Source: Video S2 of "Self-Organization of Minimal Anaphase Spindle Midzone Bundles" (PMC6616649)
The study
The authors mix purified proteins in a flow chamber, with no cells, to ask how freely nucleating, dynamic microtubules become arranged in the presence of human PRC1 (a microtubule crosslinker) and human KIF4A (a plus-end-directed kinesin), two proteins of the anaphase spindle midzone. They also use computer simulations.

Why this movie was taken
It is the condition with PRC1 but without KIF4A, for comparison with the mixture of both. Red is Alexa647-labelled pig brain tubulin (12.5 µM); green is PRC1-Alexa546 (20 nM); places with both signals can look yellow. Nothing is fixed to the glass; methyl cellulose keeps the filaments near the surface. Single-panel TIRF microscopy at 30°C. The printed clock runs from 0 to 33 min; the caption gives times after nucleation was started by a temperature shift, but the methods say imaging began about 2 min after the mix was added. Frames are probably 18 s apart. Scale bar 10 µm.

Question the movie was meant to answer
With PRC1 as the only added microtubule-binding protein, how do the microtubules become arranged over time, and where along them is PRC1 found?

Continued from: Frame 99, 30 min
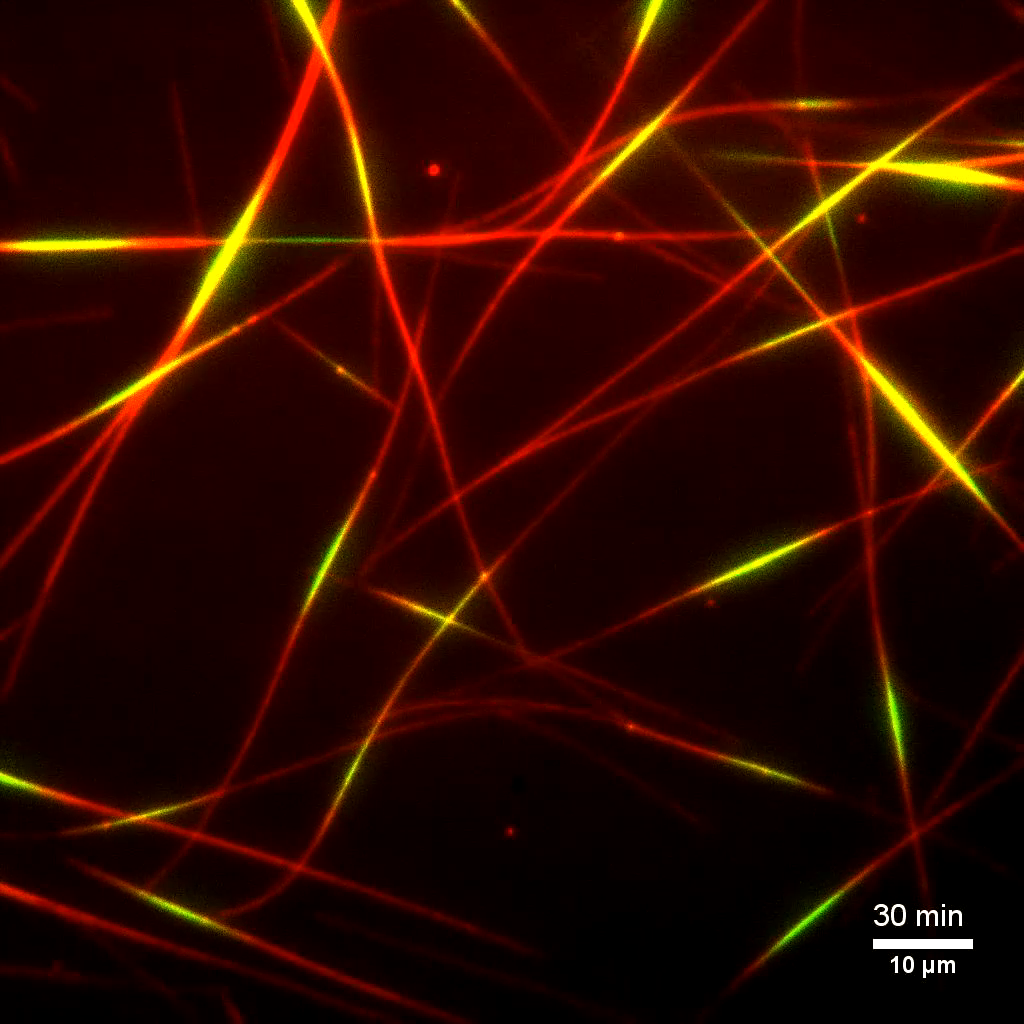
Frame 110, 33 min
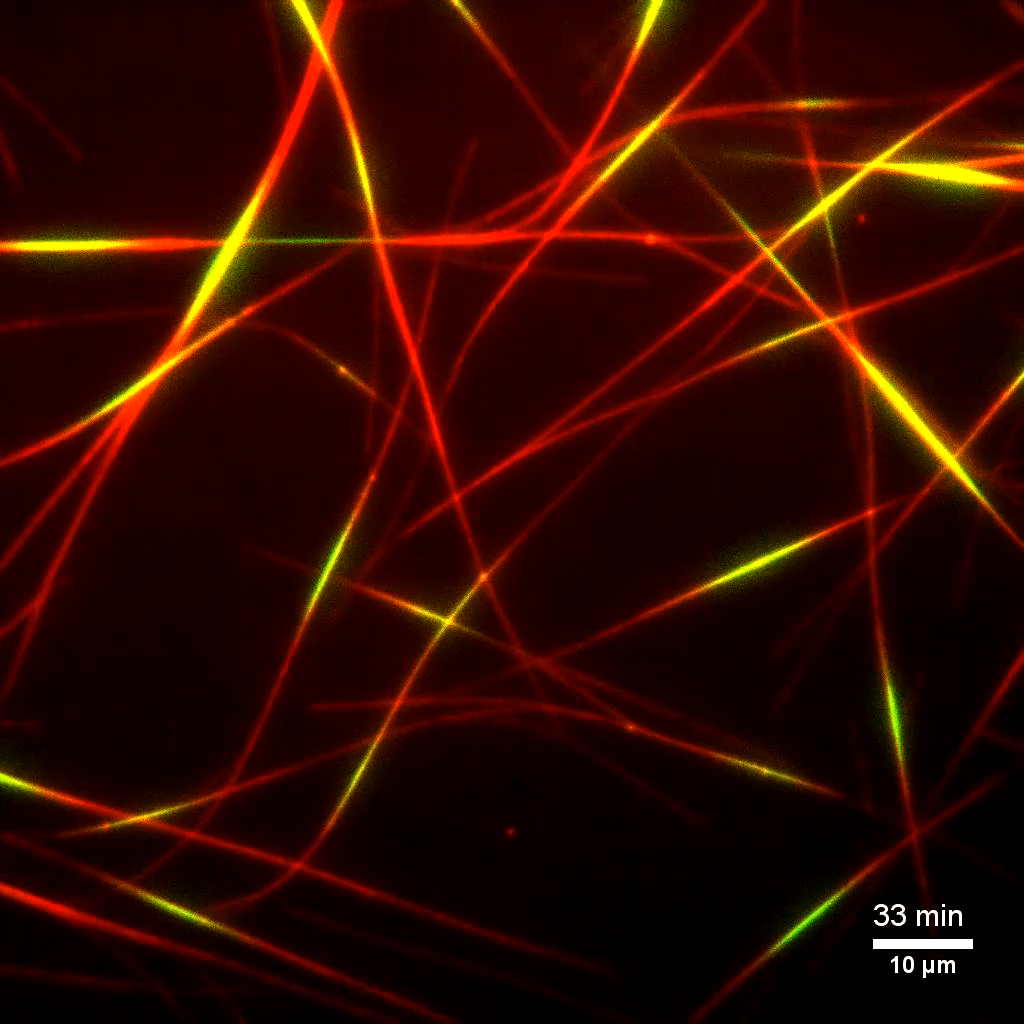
The microtubules are still assembling when the movie ends, so this network has not reached a steady state. Several arms gain about 4–7 µm in 3 min, though the curved arm left of centre that shrank away does not return; a different arm grows beside its old path. The small bundle's regrowing arm adds about another 3 µm and passes the arms that cross it, which supports the rescue reading. Its opposite arm meets a thicker bundle by about 30 min and bends to lie along it, again without a strong new PRC1 zone. Beside the thick bundle, a faint arm about 15 µm long disappears within roughly a minute, shortening from its far end, probably by catastrophe.

The crossed bundle extends an arm past a neighbour's PRC1 zone without leaving a new PRC1 patch, so crossing alone still does not recruit it strongly.

Bright PRC1 cores remain nearly fixed in length, but their faint shoulders have kept spreading: including them, the isolated bundle's PRC1 spans nearly 13 µm, against about 7 µm at 4 min. In this movie, PRC1 alone therefore accompanies separate bundles with stable crosslinked cores and long dynamic arms. These meet at many angles and stay unsorted, with no visible compaction of overlaps. The outward plus ends remain an inference.

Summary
Microtubules nucleate in solution, grow, and are bundled by PRC1 with help from methyl cellulose crowding. At clock 0, PRC1 coats short, separate rods almost end to end. By about 4 min, most microtubules have grown past the PRC1 zone, leaving a coated core and PRC1-poor arms. The likely design is antiparallel microtubules overlapping near their minus ends, with growing plus ends outward. Some early bundles merge, as when the V closes at 1–2 min. From 4 to 33 min, arms keep extending (about 1.5 µm/min per end early on) while bright PRC1 cores change little; a well-isolated bundle's stays near 8 µm, though faint PRC1 shoulders creep onto its arms. Arms push, bend and cross neighbours, and some shrink abruptly. Two arms that zipper at about 6–8 min slowly gain PRC1 along their join. Thick bundles with the same core-and-arms layout settle from solution at about 19 and 24 min. With no motor added, the cores neither visibly compact nor sort together, and the network is still growing at 33 min.

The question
With PRC1 as the only added microtubule-binding protein, the microtubules form separate bundles whose long arms become a loose, crossing network. PRC1 lies along a broad central zone of each bundle, and the arms beyond it carry little. The 0 min frame shows nearly complete coating, 4 and 9 min show the arms emerging, and 17, 25 and 33 min show PRC1 zones persisting, with softer borders, as the arms lengthen. The movie answers arrangement and PRC1 location clearly for these bundles, but polarity only partly: plus ends and antiparallel overlap are inferred. It also cannot separate PRC1's bundling from crowding, or establish KIF4A's effect without the mixture.

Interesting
1. Bright PRC1 cores nearly stop lengthening within minutes, yet differ between bundles (about 2 to 18 µm). Early overlap geometry may fix their length, or free PRC1 may run out. Faint shoulders still spread: including them, one bundle's PRC1 grows from about 7 to 13 µm. Slow minus-end growth or weak binding to arms could do this. The plateau and the shoulders are clear, their causes uncertain. Polarity-marked microtubules, PRC1 titration, late PRC1 addition and photobleaching recovery would help separate these.

2. Most late arm contacts, including shallow ones, gain no strong PRC1, although plus ends meeting head-on should offer antiparallel partners. One early pair that zippered is the exception: PRC1 rises over about 10 min to several times the level on other arms, still far below a core. PRC1 depletion, poor alignment or the arms' mechanics could limit pairing elsewhere. I am fairly confident of the observation. Adding PRC1 late, or steering arms together with optical traps, would test this.

3. One small bundle loses an arm three times, at about 8, 18–19 and 27 min. Each loss stops within about 4 µm of its PRC1 zone, and the arm then regrows. Overlaps may favour rescue, but three cases in one bundle are weak evidence. Mapping many rescue sites against PRC1, at several PRC1 concentrations, would test this.

